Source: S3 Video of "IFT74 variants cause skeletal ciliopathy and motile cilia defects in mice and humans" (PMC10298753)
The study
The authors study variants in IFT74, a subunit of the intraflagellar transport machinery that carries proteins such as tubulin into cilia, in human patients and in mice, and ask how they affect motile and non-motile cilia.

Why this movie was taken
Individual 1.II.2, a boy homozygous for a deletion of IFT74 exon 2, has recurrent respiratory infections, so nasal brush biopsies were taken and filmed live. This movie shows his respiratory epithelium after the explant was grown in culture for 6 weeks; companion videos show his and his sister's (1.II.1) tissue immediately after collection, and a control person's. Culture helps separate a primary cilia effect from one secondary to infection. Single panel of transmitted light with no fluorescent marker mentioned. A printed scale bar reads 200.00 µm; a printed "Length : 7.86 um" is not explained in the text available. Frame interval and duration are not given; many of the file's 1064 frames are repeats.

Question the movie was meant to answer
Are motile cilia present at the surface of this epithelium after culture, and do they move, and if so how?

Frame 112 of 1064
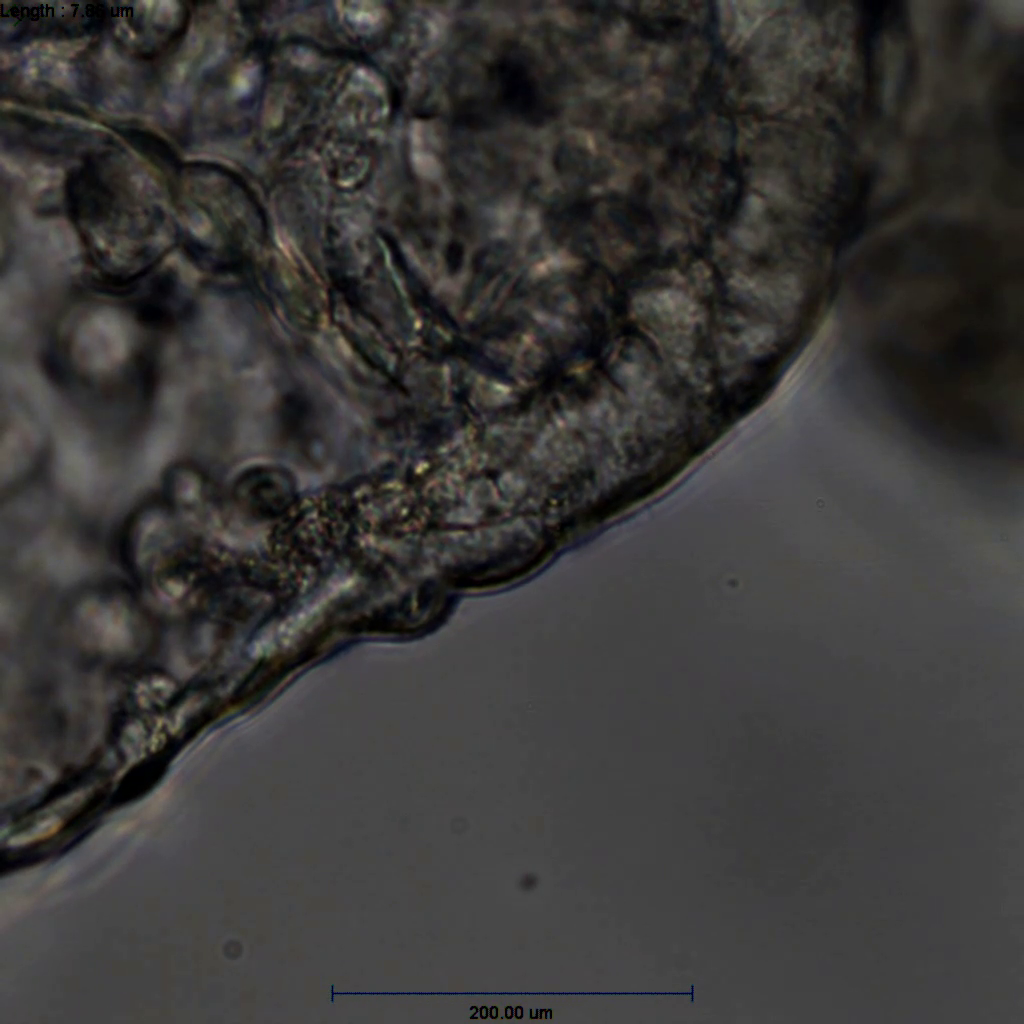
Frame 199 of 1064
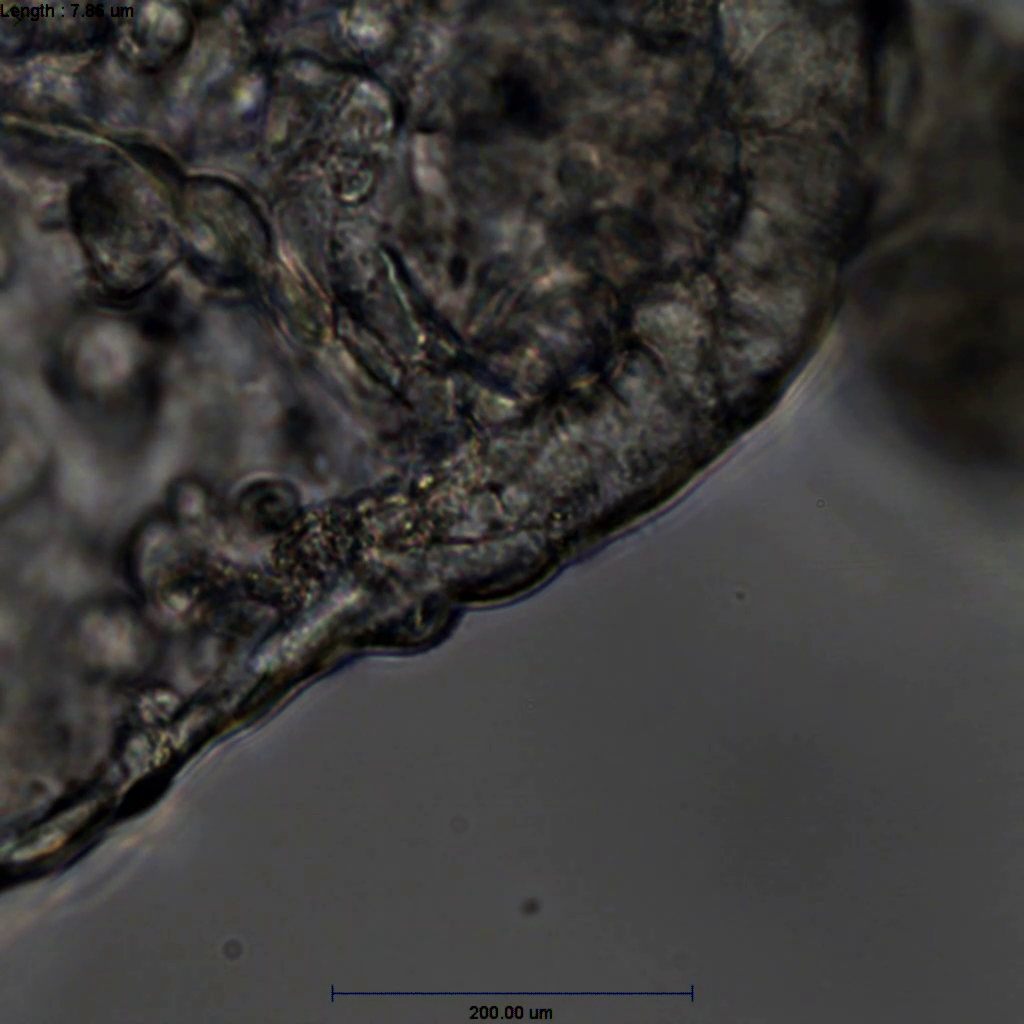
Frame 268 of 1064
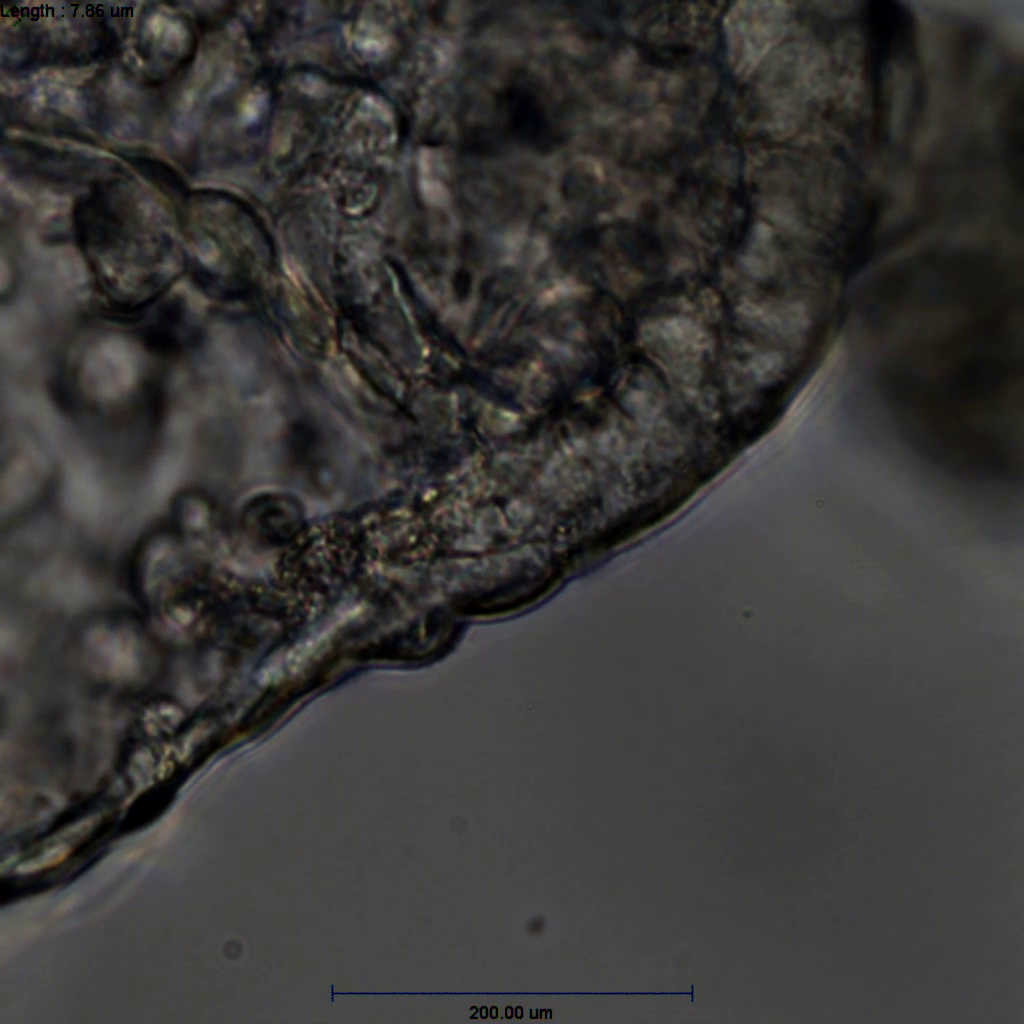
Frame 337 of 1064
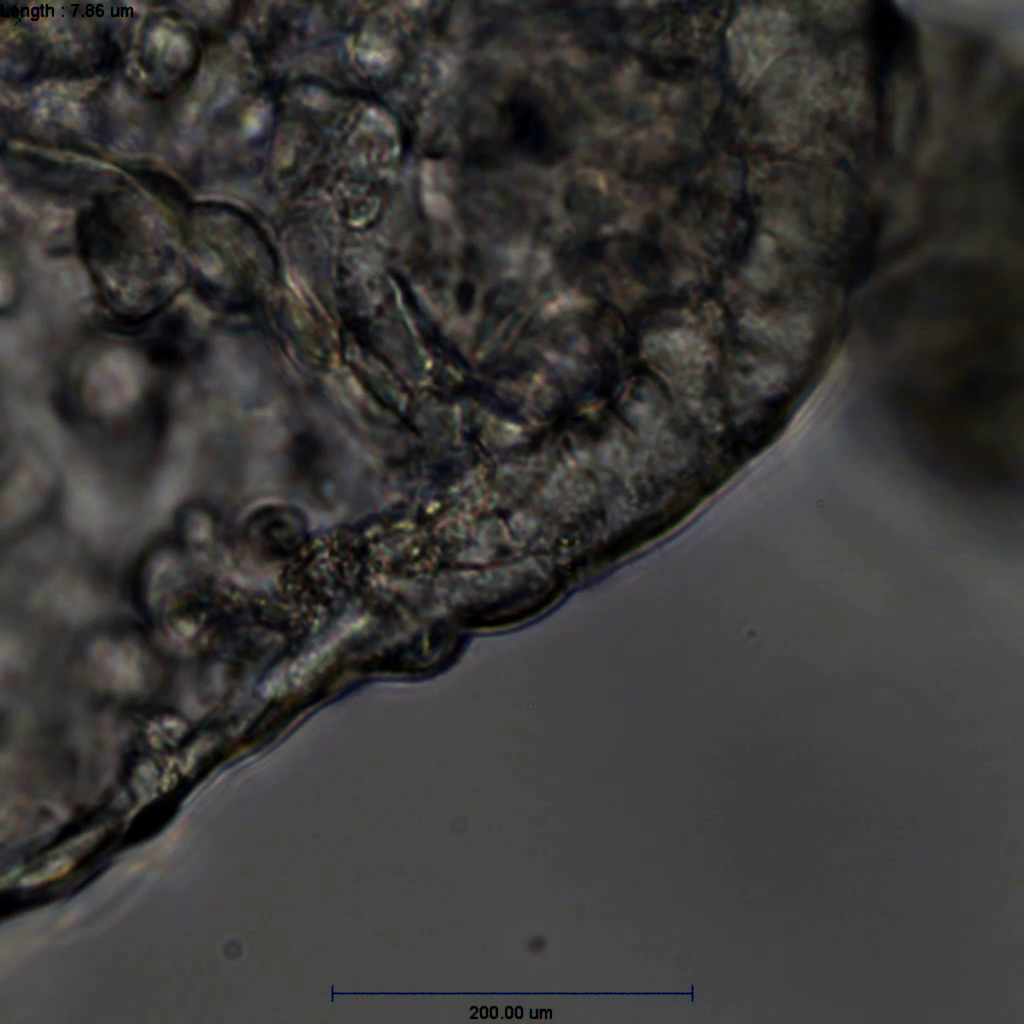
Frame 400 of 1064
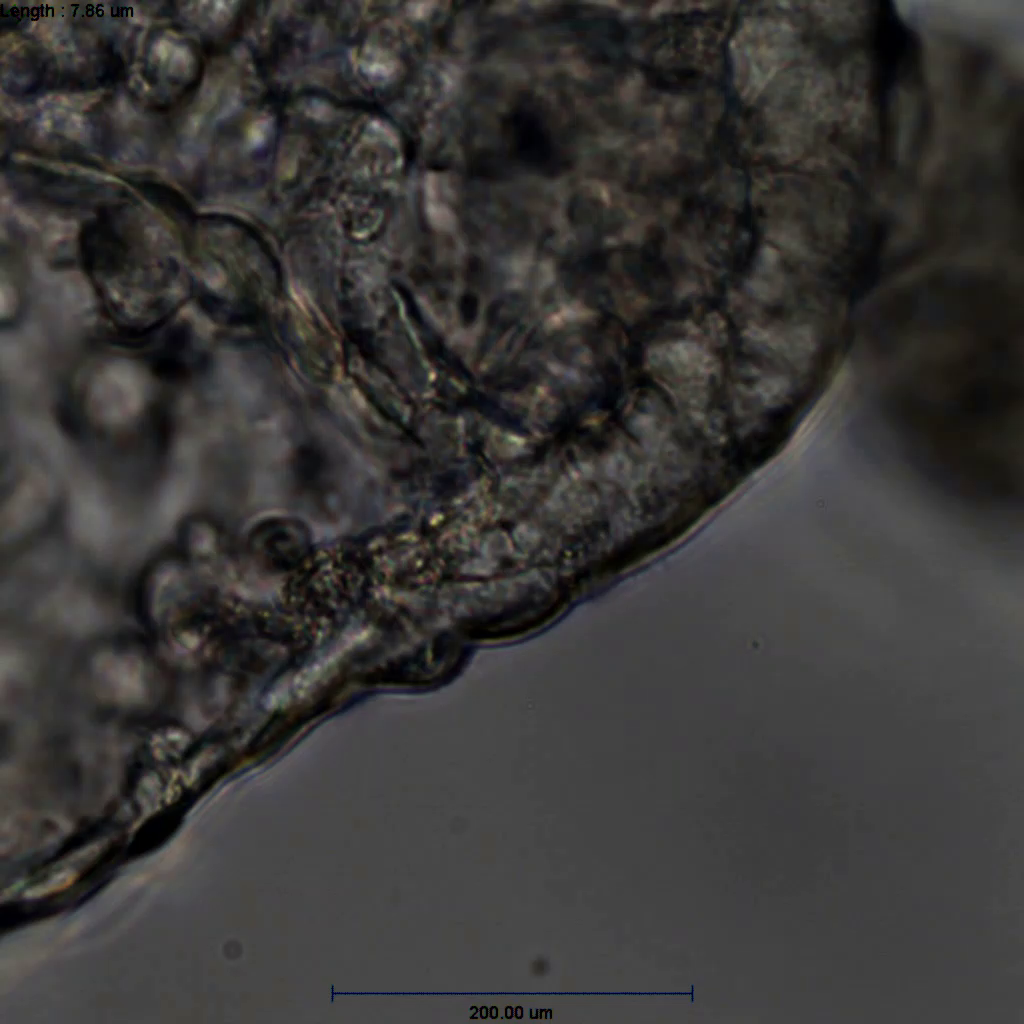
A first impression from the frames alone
The tuft's rhythm looks like an oscillator with phase slips, not random wobble. The swing times logged in the notes (41, 101, 157, 213, 267, 331, 393, 453, 513, then 617, 671, 733, then 811, 873, 935, 999, 1053) fall into runs spaced 54-64 frames apart. Extra or early swings at 365, 551, 595 and 769 interrupt them, and the interval near frame 600 drops to 22. The part nearest the bulging cells was logged at about every 40 frames. Two or more small groups of cilia that each hold their own period but couple weakly, with occasional slips, would give this pattern. In other systems, coupled cilia and flagella do show phase slips. If this holds, the dynein oscillator keeps working in cilia probably too short or sparse to synchronise through the fluid. Assembly would then be the main fault and coordination would fail as a consequence. The swing times were measured, but the slip interpretation is inference.

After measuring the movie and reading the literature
One stunted airway cilia patch shows several rhythms
In cultured airway tissue from a boy with severely stunted cilia, one small patch on the edge still moves, and its neighbouring spots seem to keep different rhythms rather than slipping in and out of one shared beat.

Several tests that the claim needs are missing. There is no movie with a known frame rate, no control made with the original encoder, no synthetic test proving that my phase analysis would detect slips, and no healthy cell filmed long enough to compare. What follows concerns one tuft in one movie.

The boy lacks the N-terminal part of IFT74, which helps carry tubulin into cilia. The paper reports sparse cilia, 0.5-1 µm long, with little motility that did not improve in culture. In this movie one stretch of about 45 pixels on the free margin does move. After removing tissue drift it appears as a row of swinging spots. Neighbouring parts favour different rhythms: about 37 file frames on the left, 31.5 on the right, 54 and 64 in the middle.

Most artefacts fall short. Tuft power in the centre, left and right bands was 109, 82 and 119; bare margin away from the tuft reached 24, 19 and 11. A drifted still frame, compressed harshly, reached 43, 15 and 5. Keyframes recur every 25 frames and tissue shakes near 14. Two results count against me: the centre band is only partly protected, and weaker lines near 0.0312 and 0.0275 also occurred away from the tuft, some on streaks that look like dirt.

The first reader proposed phase slips. The logged intervals do not follow one clock. Left and right were not locked one-to-one; their phase difference wound through about 5.5 cycles. The centre faded near frames 335 and 715, as two close rates would, and logged extras at 365 and 769 lie nearby. Separate, mostly independent rhythms are therefore simpler. Yet fixed rhythms explain only 17-47% of the signal, the left and right phases wander no less than noise, and the winding rate varies. Weak coupling, or one irregular beat, remains possible.

Repetition is 1 of 3 movies. One cell rim in the sister's tissue has three local lines, one of them close to a line also carried by the printed text. The boy's fresh biopsy gave none convincingly. The control's 66 frames cannot decide, so I cannot call the pattern abnormal.

Frequency patches are known in zebrafish nose, and slips and drifts in Chlamydomonas. What remains new is the possible splitting of rhythms within one stunted human tuft. Motor function, the single-cell assignment and shortness as cause are inference, not measurement.

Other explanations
1. Weakly coupled oscillators with phase slips (first reader), 25%. For: centre phase excursions of about 0.1-0.3 cycle near frames 350 and 750; uneven winding slope. Against: no 1:1 locking; two close centre lines (0.0184, 0.0157) predict fades like those at 335 and 715; excursions are under one cycle.
2. One noisy or irregular beat that spectra split into lines, or right as the second harmonic of centre, 12%. For: 2 x 0.0157 = 0.0314; low variance explained; phase wander like noise. Against: left fits no harmonic, right extends to positions with little centre power, 2:1 index 0.27.
3. Compression, dirt or drift producing the lines, 5% for the whole tuft, higher for the centre band. For: off-tuft lines, harsh still 43 in centre band. Against: still gives 15 and 5 against 82 and 119; visible swinging.
4. Temporal aliasing: absolute rates are unknown; it would not by itself merge different rates into one.
5. Tissue shake or thermal flutter, 2%: shake is near 14 frames.

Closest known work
Nearest opened: PMC9940908 (passages). Zebrafish nose has stable frequency patches that limit synchrony, and cilia on one cell tended to share a rate. Same: different frequencies side by side limit synchrony. Differs: healthy dense cilia; here different rates appear within one small tuft of a patient with stunted cilia. Left as new: only that single-tuft case, with a partial second case in the sister.
PMC3973360 (opened, passages): Chlamydomonas slips and unlocked drifts; intrinsic frequencies differ 30-40%. Here left-right looks like drift rather than slips.
PMC10586200 (opened, passages): IFT74 exon 2 deletion in two siblings, fewer and shorter cilia; keyword searches found no per-cilium frequency, but it was not read in full.
Abstract or opening only: PMC4528573 and PMC6097603 (phase defects), PMC4518617 (isolated-cilium beat in PCD).

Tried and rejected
Single 54-64 frame clock: rejected. Keyframe origin: rejected (period 25). Compressed still: rejected for left and right, less cleanly for centre. n:m locking: none convincing, largest index 0.52 for centre-left 3:2, right-left 7:6 at 0.26. First parts of checks failed on memory and an argument and were redone in a check. Maps in a check were dominated by vibration in S1/S2 and were followed by checks. Hz from a floating particle's Brownian motion: not used, since it depends steeply on pixel size and the printed bar makes cells implausibly large. Not run, call limit reached: still control for S1, multiple-comparison correction, matched off-tuft phase analysis, a synthetic slip test to show the method can detect slips.

